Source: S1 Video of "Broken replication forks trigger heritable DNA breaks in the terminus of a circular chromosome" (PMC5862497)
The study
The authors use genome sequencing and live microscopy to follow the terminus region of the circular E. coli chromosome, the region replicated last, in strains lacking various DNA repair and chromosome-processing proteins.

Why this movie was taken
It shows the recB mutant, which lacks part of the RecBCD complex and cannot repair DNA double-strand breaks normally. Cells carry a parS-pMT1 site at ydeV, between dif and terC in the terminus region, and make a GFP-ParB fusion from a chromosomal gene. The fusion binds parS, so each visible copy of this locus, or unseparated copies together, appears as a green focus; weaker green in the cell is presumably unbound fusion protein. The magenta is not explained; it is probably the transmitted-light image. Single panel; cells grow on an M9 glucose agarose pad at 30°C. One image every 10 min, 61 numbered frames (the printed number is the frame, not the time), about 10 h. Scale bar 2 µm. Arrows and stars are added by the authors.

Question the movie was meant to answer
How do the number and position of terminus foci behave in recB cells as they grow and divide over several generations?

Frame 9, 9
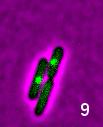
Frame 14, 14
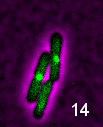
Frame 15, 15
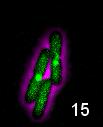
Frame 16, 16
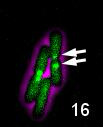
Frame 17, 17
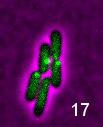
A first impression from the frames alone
The axis along which sister ydeV foci first part may differ between divisions that lose the terminus and divisions that keep both copies. Seen: in the line that repeatedly loses ydeV, the resolved pairs lie across or obliquely to the cell width (frames 4, 13, 23, and obliquely at 32), then appear as one focus before an unequal division. Before the two equal divisions the focus lengthens mainly along the cell axis (left founder at 16, giving one focus per daughter at 17; central keeper at 33, giving two daughters with foci at 35). Inference: transverse pairs could be replicated termini that fail to enter FtsK-directed longitudinal segregation because of linkage, a tailed chromosome or a lesion. Axial pairs would then be termini being handed to the two halves. The notes mention one side-by-side pair but not a link between axis and outcome. The sample is very small, sampling is every 10 min, and frame 15 shows an axial tail before an unequal outcome.

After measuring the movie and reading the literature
Sister-spot direction does not predict terminus loss
In the few repair-deficient E. coli cells that could be measured, the direction in which two copies of a late-replicated DNA site lay did not foretell whether a daughter would lose it: pairs across the cell came before 5 of 11 losses and 1 of 3 normal divisions.

The test that would settle this, many pair angles in wild-type and recB cells at 1-min sampling, cannot be run: the set has no wild-type movie and images come every 10 min. What can be measured goes against the claim.

When E. coli divides, the last-replicated part of its chromosome must be shared between daughters. In recB cells one daughter often loses it. The first reader proposed that the two copies first part across the cell before losses and along the cell before equal divisions.

The individual pairs are real: about 52 degrees to the cell axis at frame 4, 51-71 at 12-13, 69-72 at 23, all before losses, and 4 at frame 16 in the left founder before its equal division. The contrast fails on the same movie. At frame 16 the right-hand losing cell has an axial pair, 4 degrees and 0.75 um apart across the constriction, arrowed by the authors; its focus-less daughter is starred at 18. Frame 32 is only 29 degrees. First resolved pairs are near-axial in 4 of 6 losing cycles. The second 'axial' equal division is not resolved, leaving one. By count, a pair above 45 degrees occurs in 3 of 6 losing cycles and 0 of 1 equal.

Across S1, S2, S4, S5 and S7, it occurs in 5 of 11 losing and 1 of 3 equal cycles (Fisher p = 1). The equal case, in S4, is arrowed: 66-83 degrees at 27-28, then 14-17 at 33-34, then one focus in each daughter. It is recA recD, and both its daughters later lost a copy, so it is not proof for recB. Three equal cycles cannot exclude a weak bias. In S5 the losing cell was somewhat more oblique than its neighbour, and one S4 founder I failed to fit looks oblique before a loss; both lean the reader's way.

In five cycles, four losing and one equal, the pair is seen to turn from above 45 degrees to near-axial before division. The simplest reading is that paired termini sit at midcell at changing angles and separate along the cell late, whatever the outcome. The cause of turning, including FtsK, is untested. Midcell pairing of sister termini until division is known in RecB+ cells.

The source paper reports no pair axis in the text passages and figures I opened (1, 2, 4-8). Its nearest result is stronger: in matP recB, loss occurs specifically where both foci remain close in the division plane. That is persistence at the septum, not direction. Nothing new is established here.

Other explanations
1. The reader's idea: transverse pairs are termini that cannot enter FtsK-directed segregation. For: S1 3/6 losing versus 0/1 equal, and the S5 neighbours. Against: 6 of 11 losing cycles show no >45 deg pair in fitted frames; first pairs near-axial in 4 of 6 S1 losing cycles; S1 frame 16; S2 and S7; the S4 bottom cell. As a rule on outcome: 0.03. FtsK part untested; no ftsK movie.

2. Weak bias: copies that will be lost stay longer at midcell and so are caught transverse more often. For: in matP recB the authors report loss specifically where both foci remain near each other in the division plane. Against: 5/11 versus 1/3 shows no difference. Not excluded, about 0.1.

3. False doublets from saturation, compression or neighbour bleed. For: S1 frames 1-2 right cell; low-ratio fits give arbitrary angles. Against: S1 frames 4, 16, 23 and S4 frames 14, 27, 33 have two similar lobes. About 0.05 as a cause of the main pairs.

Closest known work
PMC5862497 (opened, source): nearest. Same movie; in matP recB both foci staying in the division plane goes with loss. It concerns persistence at the septum, not pair axis.
PMC5638614 (opened by passages): same group; two foci before loss, loss at the septum in one daughter; no pair angle in passages read.
PMC7394560 (opened by passages): sister ter loci stay paired at midcell until division in RecB+ cells; no axis-outcome test in passages read.
PMC3140498 (not opened; abstract opening only): late segregation and FtsK activity near dif.
Left as new: nothing established. The turning of pairs from transverse to axial in 5 cycles (4 losing, 1 equal) is an unquantified detail I did not find described, and fits known pairing followed by late separation.

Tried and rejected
Unequal-amplitude fits (ratio <0.5) were not counted. R1 frames 1-2 not relied on (neighbour focus). M1 frame 18, just after birth, only just passes (elongation 1.49-1.53). S5 lower frame 19 (41 deg, elongation 1.45) and S5 upper frame 12 (41 deg, 1.36) fall below threshold. S4 upper founder (frames 17, 20) discarded because my guessed centres missed the cell; visually its frame-17 pair is oblique and arrowed, and the cell then loses a focus, which would favour the reader. S1 central daughters at 39-42 have no readable outlines. S6 not fitted.

